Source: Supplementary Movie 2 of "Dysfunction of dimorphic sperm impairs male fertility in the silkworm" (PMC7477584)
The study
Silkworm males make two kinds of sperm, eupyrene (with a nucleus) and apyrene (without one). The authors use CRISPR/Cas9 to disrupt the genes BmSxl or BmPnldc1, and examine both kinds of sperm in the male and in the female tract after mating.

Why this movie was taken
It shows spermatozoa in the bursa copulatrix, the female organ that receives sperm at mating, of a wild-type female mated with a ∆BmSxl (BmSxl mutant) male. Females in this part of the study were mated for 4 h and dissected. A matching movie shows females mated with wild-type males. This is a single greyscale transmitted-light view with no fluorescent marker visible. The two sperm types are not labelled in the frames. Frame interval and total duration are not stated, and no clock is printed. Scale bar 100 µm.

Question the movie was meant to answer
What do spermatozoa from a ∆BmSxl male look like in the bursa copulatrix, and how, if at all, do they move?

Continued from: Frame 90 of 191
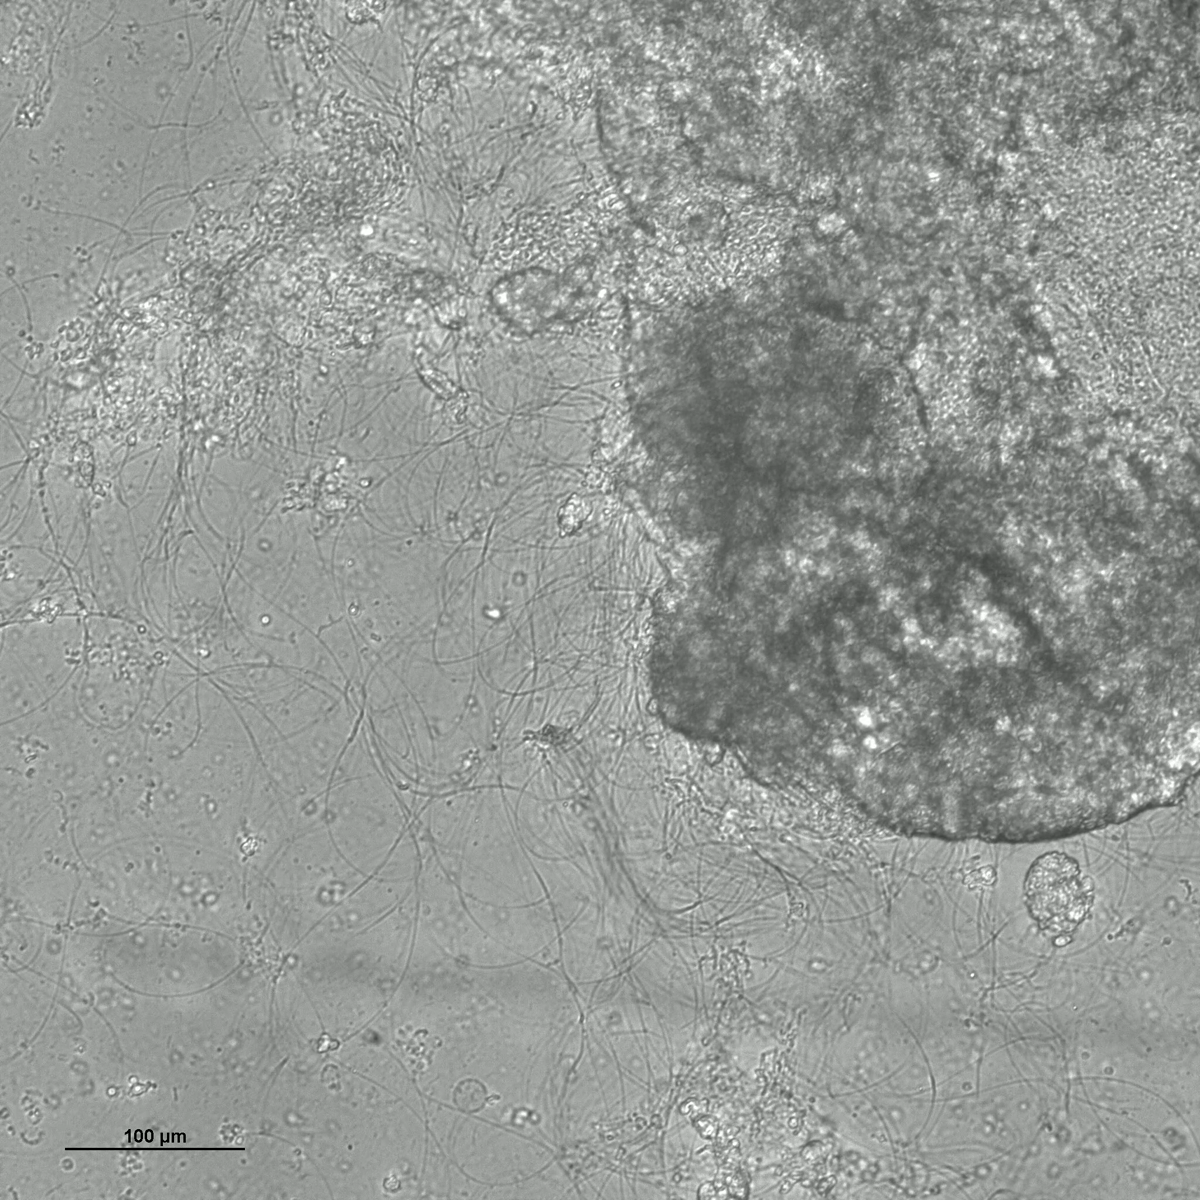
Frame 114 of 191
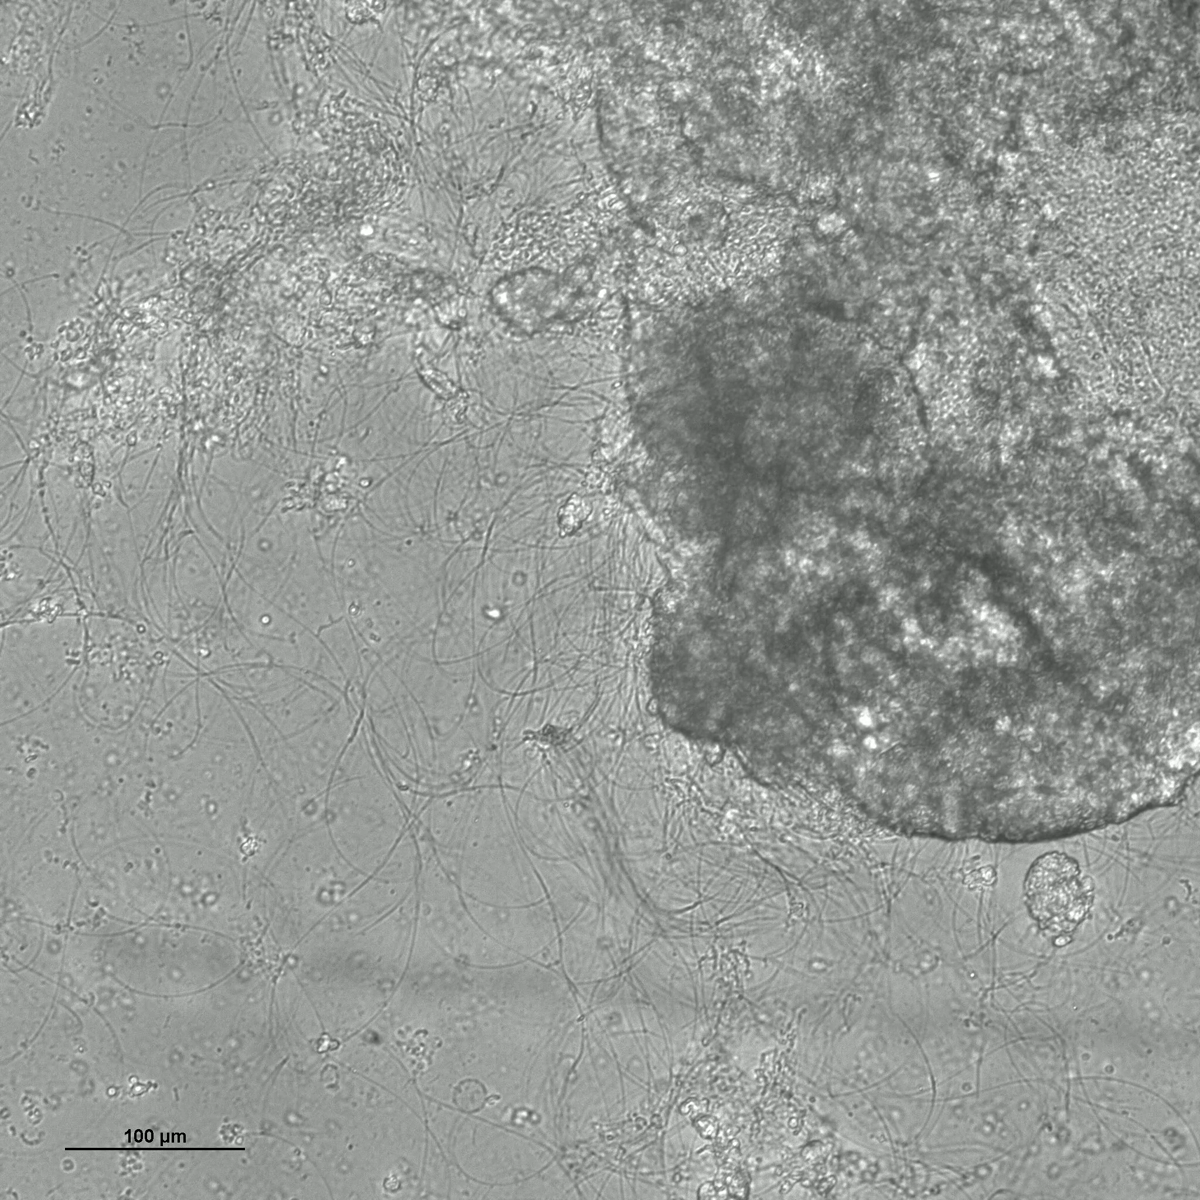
The sperm from the ∆BmSxl male remain quiescent past the midpoint of the recording. Tails hanging from the granular clump, the crossing fan below it and the forked strand keep their bends and contacts, and no flagellum starts to beat or advances. Large clumps and vesicles among them hold their places, and the small free particles only wander in unrelated directions, so there is still no sign of stirring.

The stillness may mean different things for the two sperm types. In Lepidoptera generally, apyrene sperm begin to swim soon after reaching the bursa, whereas eupyrene sperm stay immotile until they leave their bundles and swim slowly even then (PMC10926456). A motionless eupyrene population might therefore be unremarkable, and the more telling absence is of any actively beating apyrene-like sperm. Apyrene sperm could be missing, or present but immotile; unlabelled filaments cannot separate these possibilities, and loss of motility during dissection remains open.

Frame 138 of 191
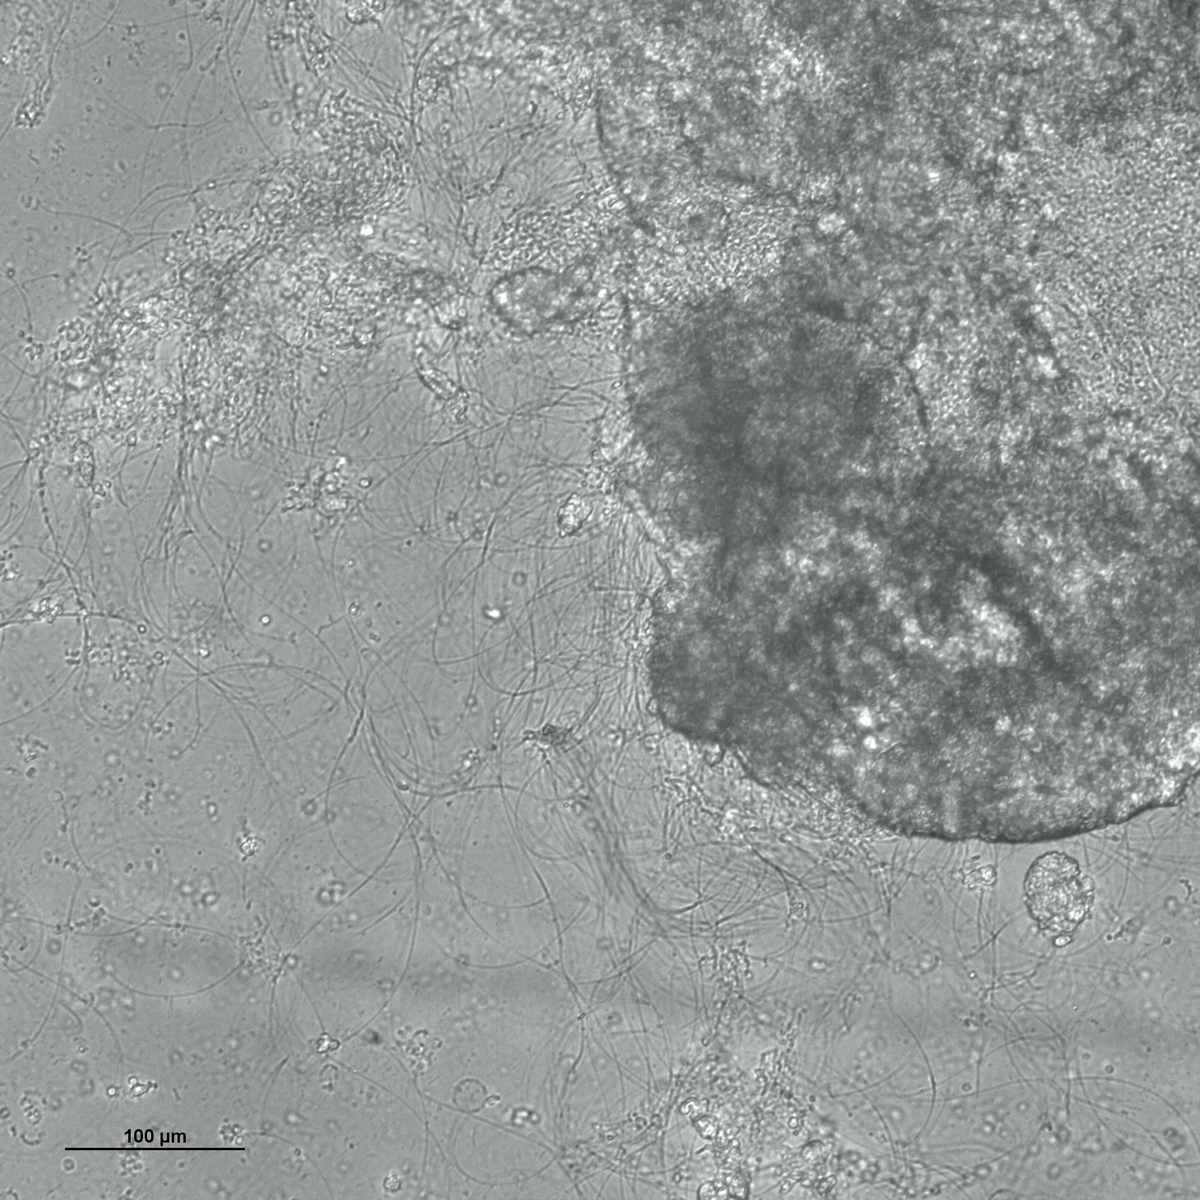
The sperm from the ∆BmSxl male remain quiescent almost three-quarters of the way through the recording. The tails descending from the granular clump, their crossings with neighbouring filaments and the strand beside the dense mass keep the same curves, and no flagellum starts to beat or advances. Small free particles wander by about half a micrometre, some by more than 1 µm, but not together, so there is still no sign of stirring.

This continued stillness also limits what the scattered sperm can tell us. Because no filament is leaving a strand here, the single tails must have separated before filming, either in the male or female tract or when dissection spilled and spread the contents. Their dispersal is therefore not evidence of motility now, nor proof that bundles came apart normally. A defect in the flagella, failed activation and loss of motility during handling all remain possible.

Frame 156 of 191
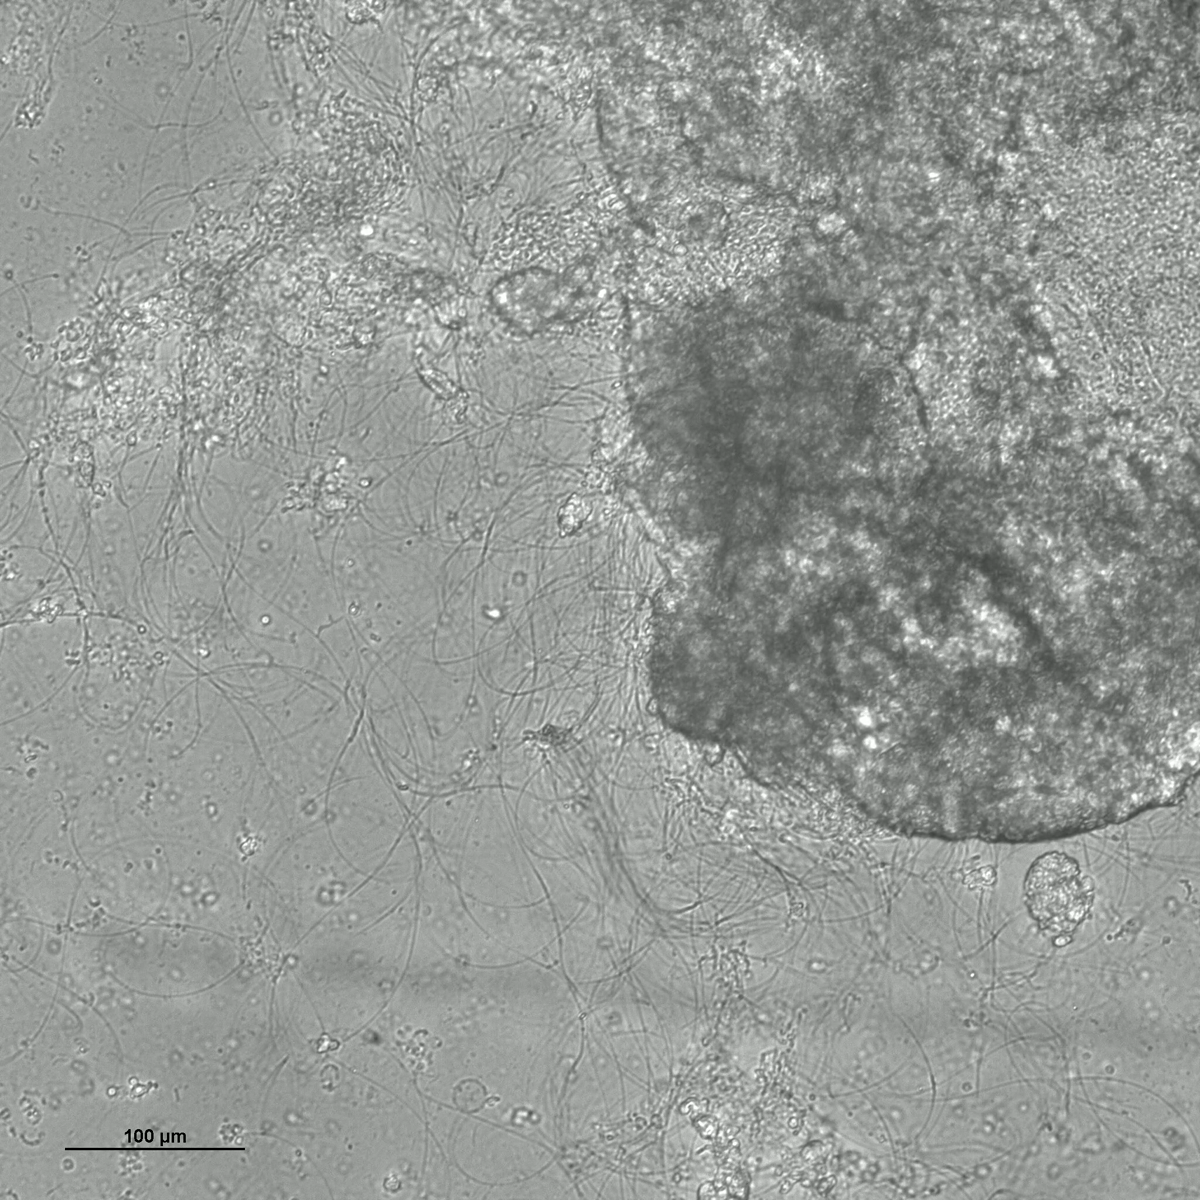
The sperm from the ∆BmSxl male remain quiescent. The forked strand, the tails crossing below the granular clump and the lone arcs keep their bends and contacts, with no travelling wave or advance. Slight differences in the faintest tails stay within flicker, and the small free particles in the open fluid only jostle individually.

The resting shape is a poor clue to the state of the flagella. Most resolvable tails here form broad, smooth arcs rather than a series of frozen beat-like bends, which might suggest flagella that were never activated. However, similar long, smooth arcs are also present in the matching wild-type movie, where they shift only modestly, while thinner, kinked filaments writhe in tangles. Broad arcs are therefore an ordinary shape for one class of sperm, probably eupyrene, and say little about a defect. The more informative difference is that no writhing tangle of kinked filaments is resolved in this field. Structural axonemal defects, failed activation and absence of the active sperm type all remain possible, and the sperm type is still unproven.

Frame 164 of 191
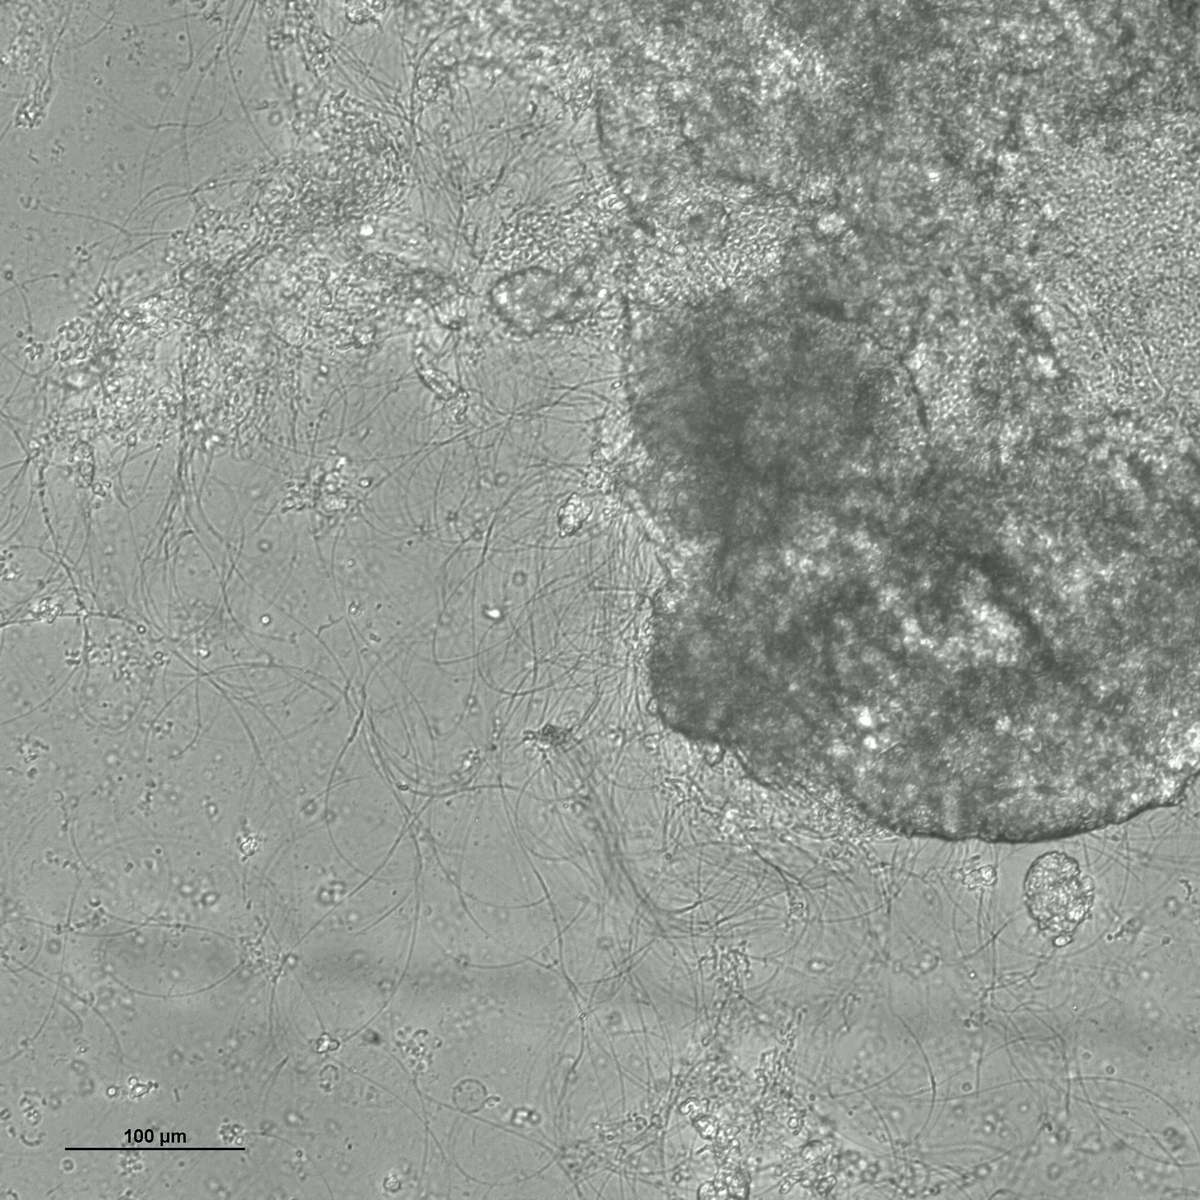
The sperm from the ∆BmSxl male remain quiescent. The looping tail that ends in a small granular clump, the forked strand and the filaments crossing below it keep their curves and contacts throughout, with no twitch, travelling bend or advance above flicker.

The stillness is also uniform: lone tails and aligned strands are equally inactive. In other species, sperm with partial axonemal defects, such as loss of some dynein arms, often still twitch or beat weakly, and not even that is resolvable here. A cause shared by all these sperm is therefore plausible, such as missing activation or fuel, or loss of motility during handling. A complete axonemal failure would look the same, as would a field made up mostly of one inactive sperm type, for example eupyrene sperm without active apyrene partners. The faintest tails could still hide small movements.

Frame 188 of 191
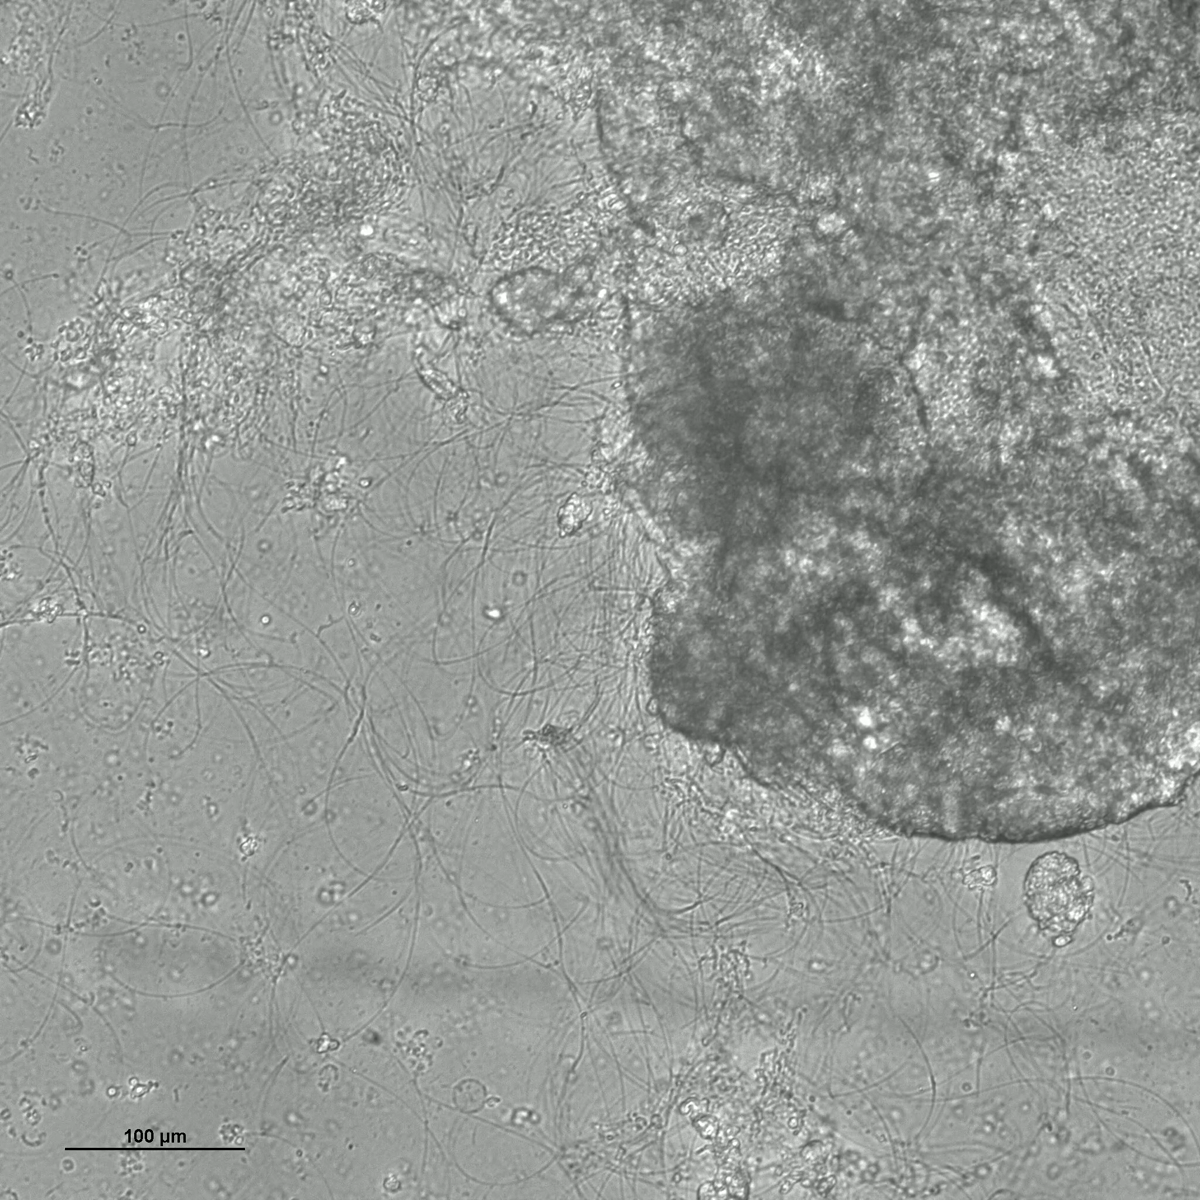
The sperm from the ∆BmSxl male remain quiescent to nearly the end of the recording. Tails hanging from the granular clump, the forked strand and the crossing filaments below keep their bends and contacts, with no beat, advance or further separation above flicker. Only small free particles move, by up to about 2 µm in this stretch and in unrelated directions.

The movie's answer is therefore that sperm reach the female and many lie apart, but none resolvable here is visibly swimming or stirring the contents. The matching wild-type mating does contain vigorously writhing filaments, which argues against routine dissection damage, although one preparation of each kind cannot exclude it. In earlier silkworm work, no apyrene sperm were detected in spermatophores from Sxl-mutant males, and their eupyrene sperm did not reach the spermatheca (reviewed in PMC10926456). This field fits that picture: without active apyrene sperm, eupyrene sperm would probably lack the agitation thought to help them leave the bursa. That link is inference, because the movie shows neither sperm identity nor the spermatheca. Nuclear staining would help, but Sxl-mutant apyrene bundles can fail to eject their nuclei (PMC12956816), so nuclear shape and position would matter as well as presence.

